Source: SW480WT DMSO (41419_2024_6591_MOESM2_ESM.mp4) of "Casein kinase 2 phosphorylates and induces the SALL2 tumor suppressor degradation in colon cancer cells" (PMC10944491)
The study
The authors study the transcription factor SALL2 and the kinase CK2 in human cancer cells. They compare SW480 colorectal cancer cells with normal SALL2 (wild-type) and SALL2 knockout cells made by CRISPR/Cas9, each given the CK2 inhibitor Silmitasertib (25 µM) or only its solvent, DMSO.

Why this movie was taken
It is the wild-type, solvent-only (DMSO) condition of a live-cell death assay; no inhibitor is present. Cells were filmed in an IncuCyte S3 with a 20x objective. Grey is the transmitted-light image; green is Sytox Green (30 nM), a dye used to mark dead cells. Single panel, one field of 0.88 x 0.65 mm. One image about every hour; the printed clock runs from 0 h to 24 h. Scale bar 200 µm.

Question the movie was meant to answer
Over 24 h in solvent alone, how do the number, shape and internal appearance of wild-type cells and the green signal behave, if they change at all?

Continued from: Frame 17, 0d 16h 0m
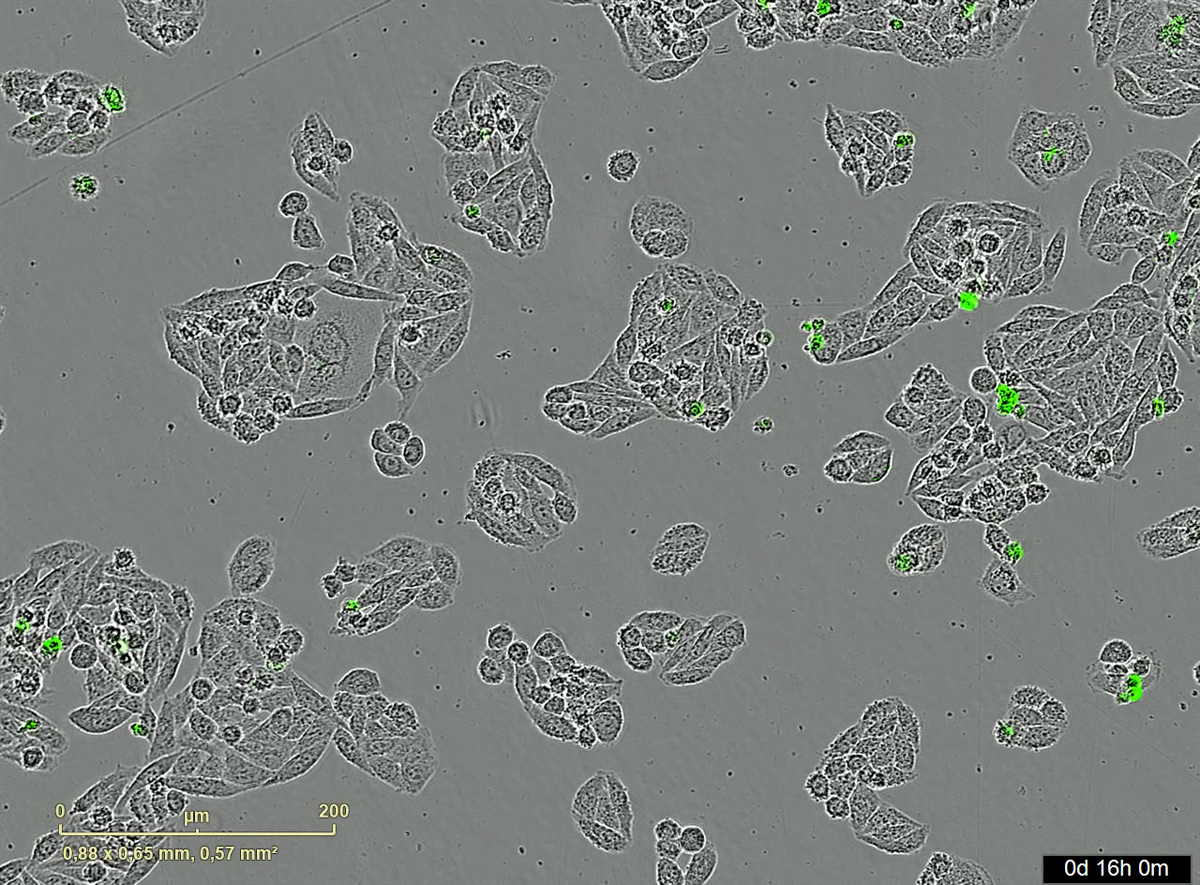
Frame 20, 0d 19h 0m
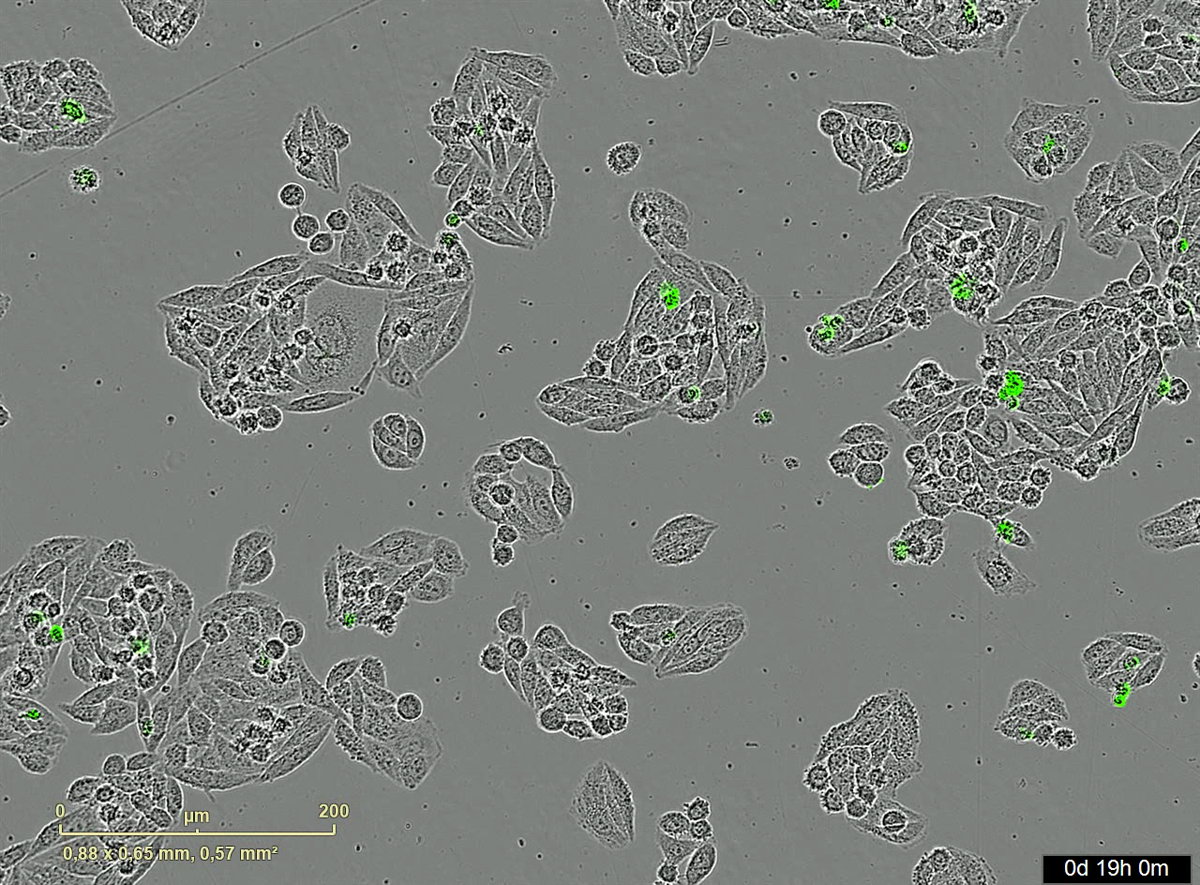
The population keeps dividing and its islands are starting to join, while death stays scattered. In the small lower-right island, the rounding ended in a near-synchronous set of divisions: about three spread cells at 15 h had become six compact, dye-free cells by 17 h, which flattened into a polygonal sheet by 18 h. The whole passage from flat cell to re-spread daughters took about three hours. The sphere beside the corpse cluster stayed round until 18 h and gave way to smaller cells by 19 h, while a second sphere next to it divided an hour earlier. Below it, many small, round, Sytox-negative cells have accumulated, probably daughters. The isolated foursome has flattened into four wedge-shaped cells along straight contacts, so its adhesion and spreading have caught up about twelve hours after division.

The large central island now touches the small round island above it, its cells bridging the former gap. Within it, a weak Sytox spot became bright by 19 h, a local membrane failure.

The corpse that had reached the outer edge of the island above the large right-hand one now lies back among living cells, its signal patchier, so it has not been expelled. Widespread vacuolation remains absent.

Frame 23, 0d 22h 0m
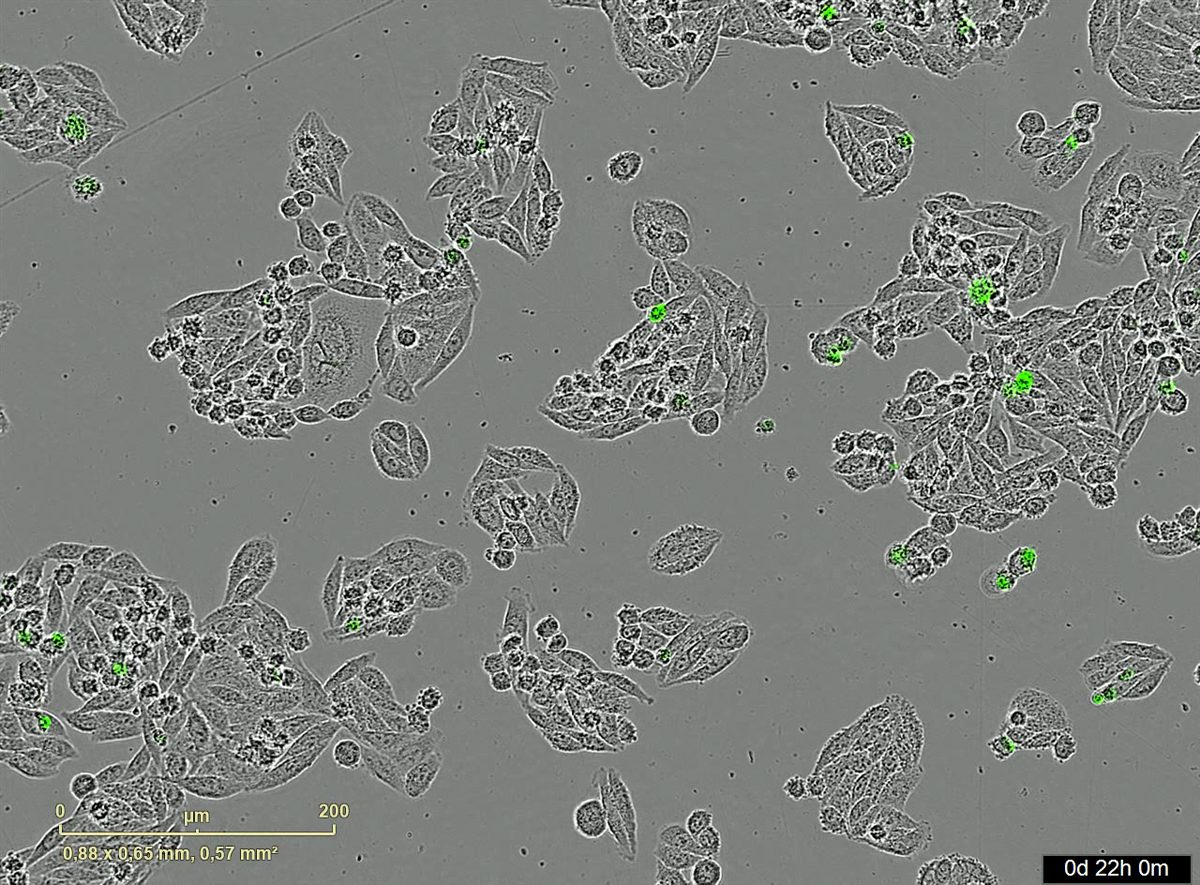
Mitosis and re-spreading still drive this SALL2-wild-type population. The clearest case is on the upper edge of the island just above the large right-hand one: a smooth sphere at 20 h is a round pair by 21 h, and that edge is flat by 22 h. The small round cells below the strongly Sytox-positive cluster have largely become a polygonal, dye-free sheet, which supports reading them as daughters rebuilding substrate and cell contacts. A flat island at the right edge raised a sphere by 21 h and several small round cells by 22 h. The flat sheet of a few cells at the bottom of the field has lost one flat cell and gained a large sphere, probably the same cell entering mitosis.

Death stays local. The lone flat cell below the large right-hand island, survivor of the early flat pair, was still spread at 19 h, contracted to a ball by 20 h, blebbed at 21 h and at 22 h carries Sytox beside a swollen membrane blister. It repeats its partner's course of retraction, blebbing, ballooning and dye entry, in about two hours rather than four, as expected if both died by apoptosis ending in secondary necrosis. Signal at older corpses fluctuates, and widespread vacuolation remains absent.

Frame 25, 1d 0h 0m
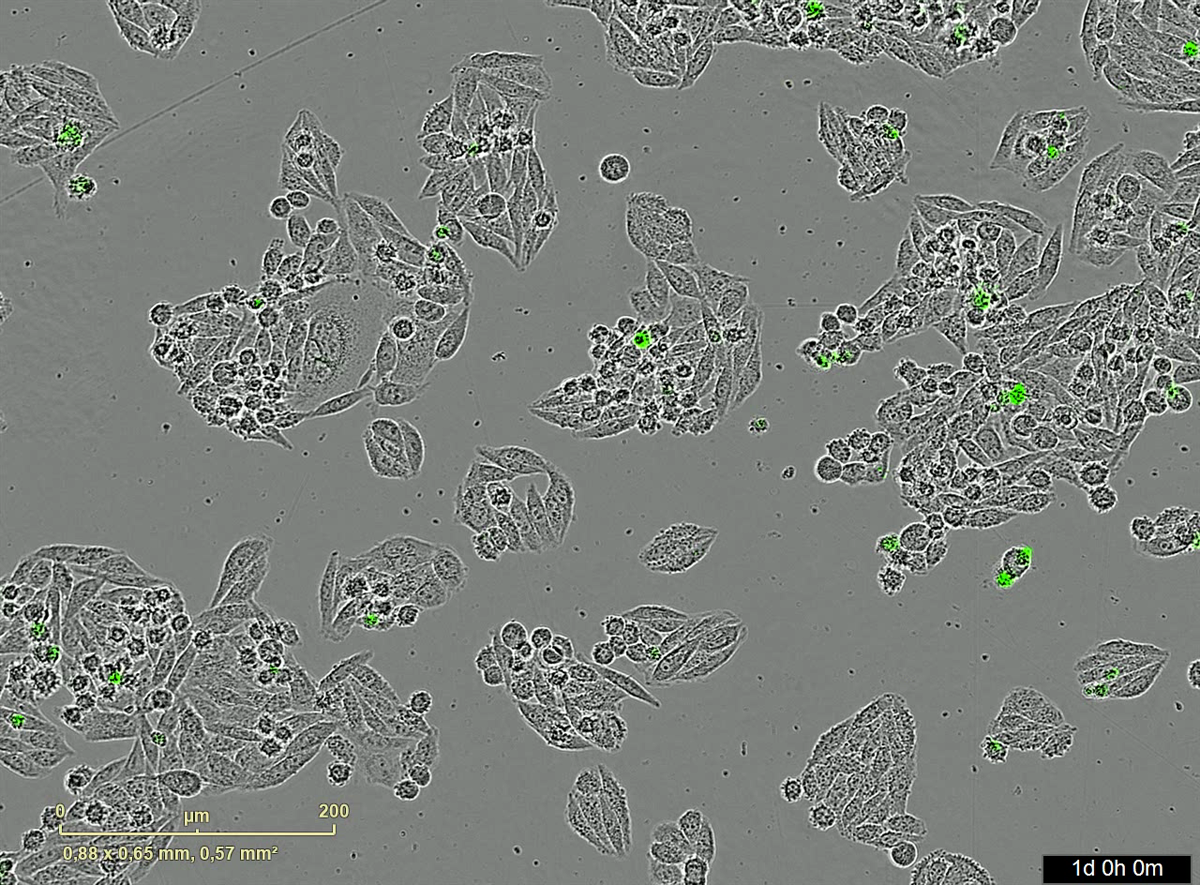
The population ends the 24 h as it has run throughout, dividing steadily with scattered death. The large sphere beside the flat pair at the bottom of the field is gone by 23 h, and that site is a flat, dye-free polygonal sheet with more cells by 24 h. A sphere at the lower right of the large lower-left island gives way to smaller round cells. Both fit completed mitoses. The small upper-right island that held rounded cells at 22 h has re-spread, while its left-hand neighbour has raised several.

The lone cell below the large right-hand island has collapsed into a compact, strongly Sytox-positive body, the end of its death. Elsewhere Sytox stays mainly at existing sites. In the area in view throughout, cells now cover about 50% of the surface against 36% at the start, while Sytox-positive area is less than half its 5–6 h peak and back near its starting level.

Thus wild-type cells with uninhibited CK2 show growth with low, probably largely apoptotic turnover in solvent. Cytoplasm stays granular without widespread vacuolation, so large vacuoles or a broad Sytox rise under Silmitasertib would not be explained by DMSO or filming alone.

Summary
SW480 cells grow as adherent islands. To divide, a cell rounds up, splits into two and then re-spreads and rebuilds contacts. Probable mitoses appear throughout: a rounded cell replaced by a pair at 3 h, a run of divisions in one island from 4 to 6 h, a near-synchronous pair by 8 h, about three cells becoming six in a small island between 15 and 17 h, then further cases to 24 h. Most spheres followed divide within a few hours. Re-spreading takes from about an hour inside islands to about twelve hours in an isolated foursome. Islands become more crowded, and by 19–24 h some neighbours have joined.

Death runs alongside, one or a few cells at a time. Sytox already marks a minority at 0 h. Dying cells retract, bleb and balloon before their membranes fail, two to four hours after the first change, suggesting apoptosis ending in secondary necrosis. Two flat cells that began side by side both die this way, one between 2 and 6 h, the other between 20 and 22 h. A small cluster turns positive at 14 h. None starts a wave. Many small rounded cells are still present at 24 h, and their fate is not seen.

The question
The movie answers this clearly in qualitative terms and partly in numbers. Wild-type cells in solvent appear to increase: divisions repeat, and in the area in view throughout, cell cover rises from about 36% to 50% (compare 0, 13 and 24 h). Shape alternates between flat polygons and transient spheres. The cytoplasm stays granular, without widespread large vacuoles. Sytox-positive area roughly doubles within the first three hours as cells already blebbing fail, peaks at 5–6 h and falls back to its starting level by 24 h; the number of positive sites stays at about 15 to 20. There is no broad or sustained rise.

The field shifts after 14 h, so whole-frame counts are not comparable. Cover is not a cell count. Sytox misses early death and fades from some corpses, so its fall does not mean dead cells recovered. One field cannot show replicate variation, and without the other conditions the movie says nothing about SALL2 or CK2 inhibition.

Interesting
1. In the large ring-like island left of centre, a giant flat cell rounds up by 3 h, breaks into several bodies by 4 h, and a giant flat cell re-forms at the same place by 6–8 h. From 9 h it shows at least three nucleus-like outlines, and it then stays spread to 24 h while its neighbours divide. A multipolar mitosis or one with failed cytokinesis would explain this, and is a known route to polyploid cancer cells (PMC6721694). I am confident of the rounding and the later giant, fairly confident they are the same cell, and unsure of its ploidy. A chromatin reporter and membrane marker at shorter intervals would test this.

2. Corpses often stay within living islands, move with neighbours and change in Sytox signal. Extrusion may be inefficient, with DNA degraded in place or debris engulfed. Retention is fairly clear; the mechanism is a guess. Confocal imaging with membrane, lysosome and pH-sensitive corpse labels would distinguish these.

3. A lone round cell above the central island stays dye-free for 24 h without spreading. Its surface is rough for most of that time and its width stays near 23–28 µm, until within the last hour it becomes a smooth, bright-edged sphere, as cells entering mitosis do elsewhere in the field. It could belong to the weakly adhering "sphere" subpopulation described in SW480 (PMC11379671), resist anoikis (death from poor attachment), or merely be slow to attach. I am confident it stays round, not that it divides. A longer movie, a chromatin reporter and adhesion imaging would separate these.

